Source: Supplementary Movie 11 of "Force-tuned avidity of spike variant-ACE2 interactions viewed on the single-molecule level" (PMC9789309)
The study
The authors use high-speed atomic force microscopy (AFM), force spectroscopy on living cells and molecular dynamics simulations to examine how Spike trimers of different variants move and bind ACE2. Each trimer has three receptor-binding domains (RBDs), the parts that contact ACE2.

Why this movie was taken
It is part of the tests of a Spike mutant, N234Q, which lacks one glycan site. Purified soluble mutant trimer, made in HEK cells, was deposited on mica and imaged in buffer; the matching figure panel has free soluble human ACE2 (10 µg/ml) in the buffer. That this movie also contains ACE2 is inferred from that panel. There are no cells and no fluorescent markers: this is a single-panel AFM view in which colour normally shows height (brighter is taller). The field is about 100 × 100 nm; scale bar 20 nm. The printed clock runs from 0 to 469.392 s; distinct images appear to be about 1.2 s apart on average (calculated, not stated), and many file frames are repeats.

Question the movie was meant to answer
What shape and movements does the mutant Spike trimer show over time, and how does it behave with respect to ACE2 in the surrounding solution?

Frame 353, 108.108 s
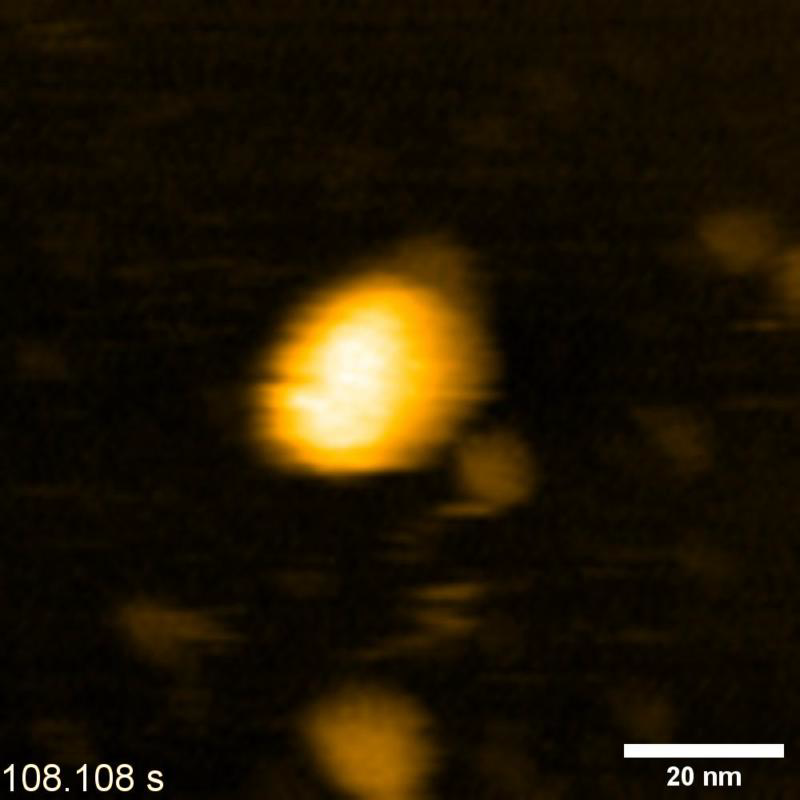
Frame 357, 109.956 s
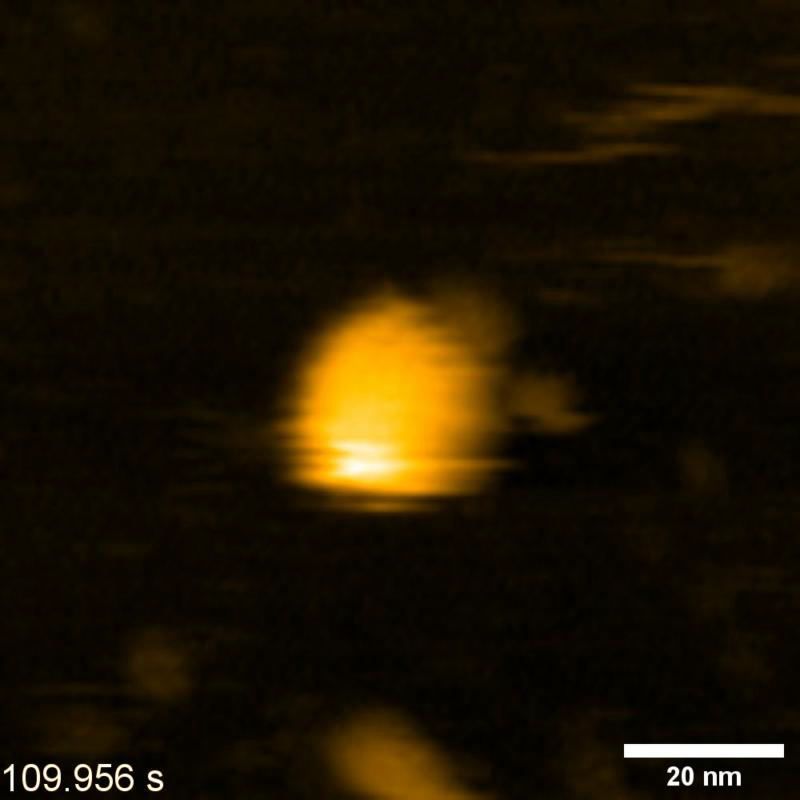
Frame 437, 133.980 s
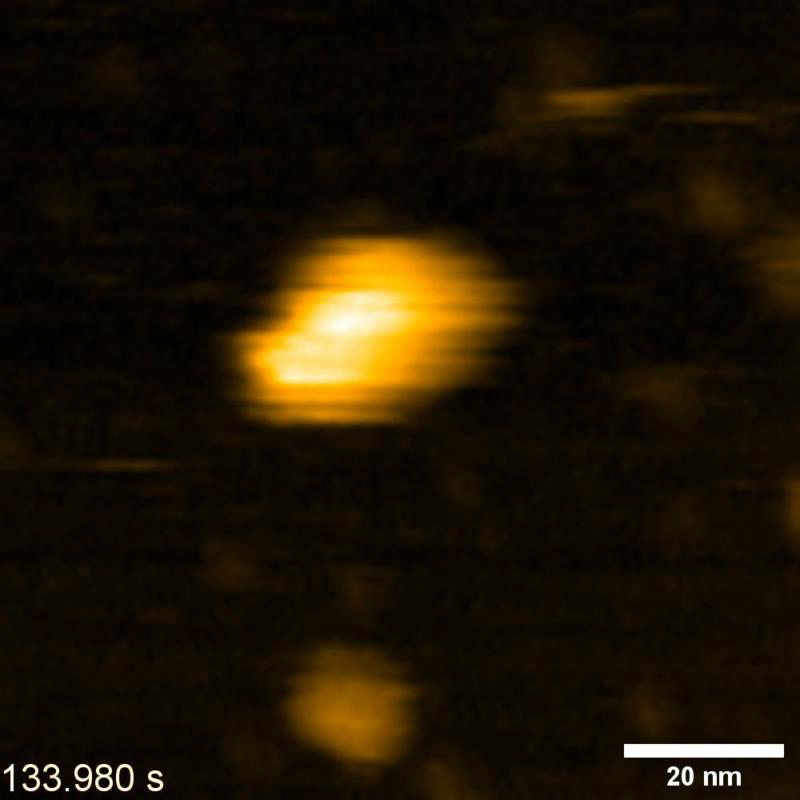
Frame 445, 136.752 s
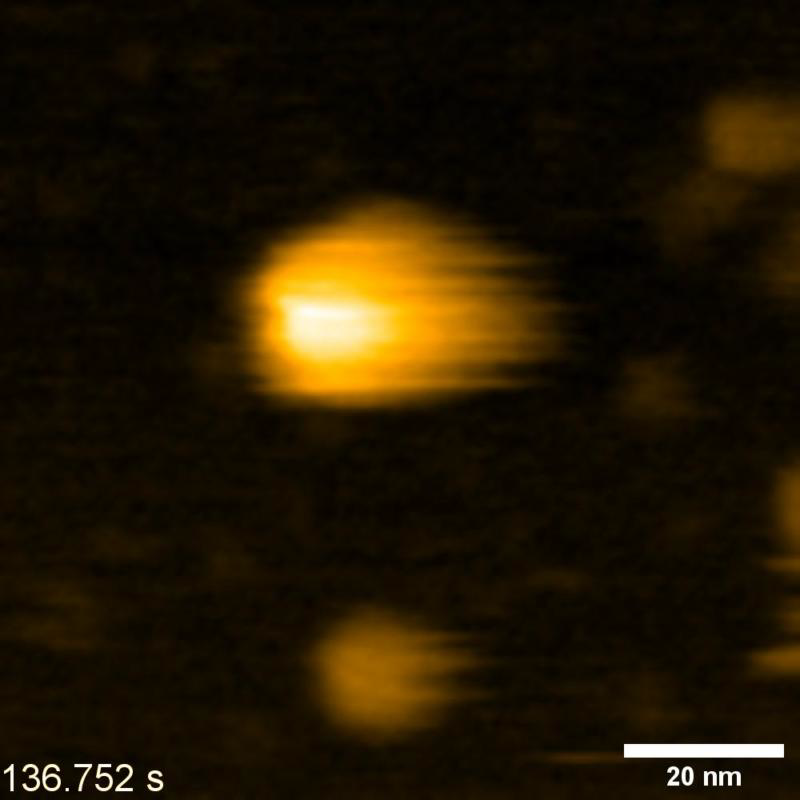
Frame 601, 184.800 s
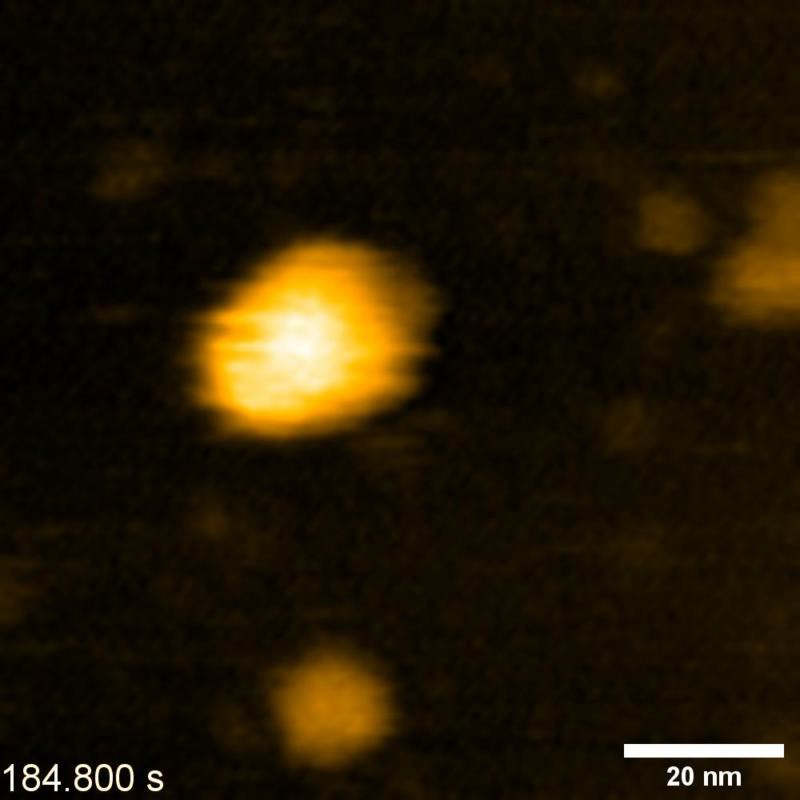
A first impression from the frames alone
A small patch repeatedly stands taller while the rest of the trimer keeps its height. From about 98 to 172 s the brightest region often collapses to a small patch on one flank, for one to a few scans, then fills out again. In several of these scans the mica and the separate particle dim with the body, so the patch rises relative to an unchanged body. Inference: a single hinged domain (RBD or N-terminal domain) makes short upward excursions in a mutant expected to stay closed, or the tip repeatedly catches one loose segment. A brief partial opening that never becomes a resolved 'up' RBD would be notable for N234Q.

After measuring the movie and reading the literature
Flickering bright patch on Spike: mostly scan-line instability
For about 75 seconds one Spike trimer often seems to raise a small bright patch while everything else dims, but the dimming fits each picture being rescaled to its own tallest point, and in most of those pictures the patch goes with unstable scan lines rather than a resolved opening of one domain.

What could not be tested. Raw heights, tip-force series, reversed scanning and a locked-closed trimer are unavailable, so no cause is proved. Everything here concerns one trimer.

What is seen. Between about 98 and 172 s the bright top of the N234Q trimer often shrinks to a small patch. Peak exceeds 1.25 times body height in 31 of 81 sampled scans, against 24 of 429 elsewhere. A lower cut-off, 1.2, no longer singles out the window.

Why the rest dims. Frame maxima are pinned near the top of the colour scale, so colour is relative to each frame. From low- to high-patch scans the body loses 12% and the particle 14%; their ratio changes only from 2.03 to 2.12. The first reader's suspicion was right. An apparent example of rescaling in Movie 10 was withdrawn, since the top of that frame's range is not visible.

What the patch is. Against the particle it rises about 15% within the window, partly through selection. High scans are slightly taller than before the window (p=0.004) but not than late scans (p=0.24), and their body is lower than in both. In 29 of 31 high scans height steps coincide with jumps of the outline in the same rows, and 25 of 31 have raised height jitter. The disturbance lies mainly in the trimer's lower half; the neighbouring particle stays steady. Heights are not two-state.

What speaks against instability. Only 14 of 31 high scans have raised lateral jitter and 3 of 31 have neither kind. Narrow bands occur in half the low scans. Peak height tracks lateral jitter (rho 0.46) but not height jitter (0.19, p=0.13; 64 scans). High scans also cluster: 15 of 16 over about 14 s, following right-smeared frames such as 439.

Interpretation. Local line-by-line instability plus colour scaling is most likely (about 75%). Protein motion, tip pushing, tip change and feedback overshoot cannot be separated. A discrete RBD or NTD excursion is unsupported (about 8%); a slower local loosening remains possible (about 12%). None of five other movies was shown to repeat the patch; Movie 10 shows broken lines on the same mutant.

The paper. It cites Movie 11 for a slight opening of one RBD, but Fig. 4 marks a dim lateral lobe, not this patch. Methods mention scars from feedback instabilities; the supplement has nothing on N234Q. The group's later paper calls N234Q exclusively closed. The nearest mechanism paper opened describes distortion of molecules moving during a raster. Little is left as new.

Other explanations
(a) Discrete upward excursion of one RBD or NTD (brief partial opening): about 8%. For: local to trimer; 9 of 24 high scans exceed the earlier 90th percentile of peak/particle. Against: no two-state height; line-locked jumps in 29 of 31; high scans not taller than late scans (p=0.24); median peak sits on a similar flank before, in high scans and late (x offset -38, -33, -39 px), although it moved to -18 px just after the window.
(b) A slower real local change (loosened or lifted region, or attached material) lasting seconds: about 12%. For: 15 of 16 high samples over frames 442-487; frames 337, 457, 460 have smooth patches. Against: this cluster follows right-smeared frames such as 439, pointing to tip or feedback trouble at that time; no domain can be identified.
(c) Display scaling alone: under 5%. Against: peak/body and jitter do not depend on display scale.
Within the best account: feedback overshoot (for: particle is under half as tall; against: trimer similarly tall in quiet periods); tip contamination (for: fairly sudden rise at 95-100 s; against: particle width 100 to 103 px); mobile or tip-pushed segment (for: lower half only).

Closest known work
PMC9789309 (source; opened): same movie; reports slight opening as a lateral lobe and recognises feedback scars; does not report this patch.
PMC13528683 (same group's later paper; passages opened): says the N234Q mutant was detected exclusively closed. Same construct; no patch flicker in passages read.
PMC10077026 (nearest for mechanism; passages opened): feedback-delay limits and image distortion when a molecule moves during the raster. Same class of effect, different molecule.
PMC7496922 (passages opened): the scanning tip disrupts binding even under gentle conditions; not a height flicker.
PMC8420505, PMC9631587: listings only.
Left as new: only that one N234Q trimer had a roughly 75 s spell of such instability.

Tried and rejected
Two-state heights: one component preferred on raw and log scales. Exponential dwells: too few runs. Rigid sideways displacement of whole lines: left and right edges barely correlated (median 0.10 in high scans). Whole-image noise: mica streaks fewer in the window (39 px against 418) and particle jitter unchanged. First particle measure gave weak or contrary correlations because objects left the field; replaced by tracking, excluding scans with the particle cut by the lower edge. Movie 10 frame 8 was my direct example of rescaling (trimer 63 against 214-222): not a clean control, because outside the label strip that frame peaks at only 118 and its true top is not visible; withdrawn as proof. Jitter comparison with Movies 6, 12, 13 judged unsafe.

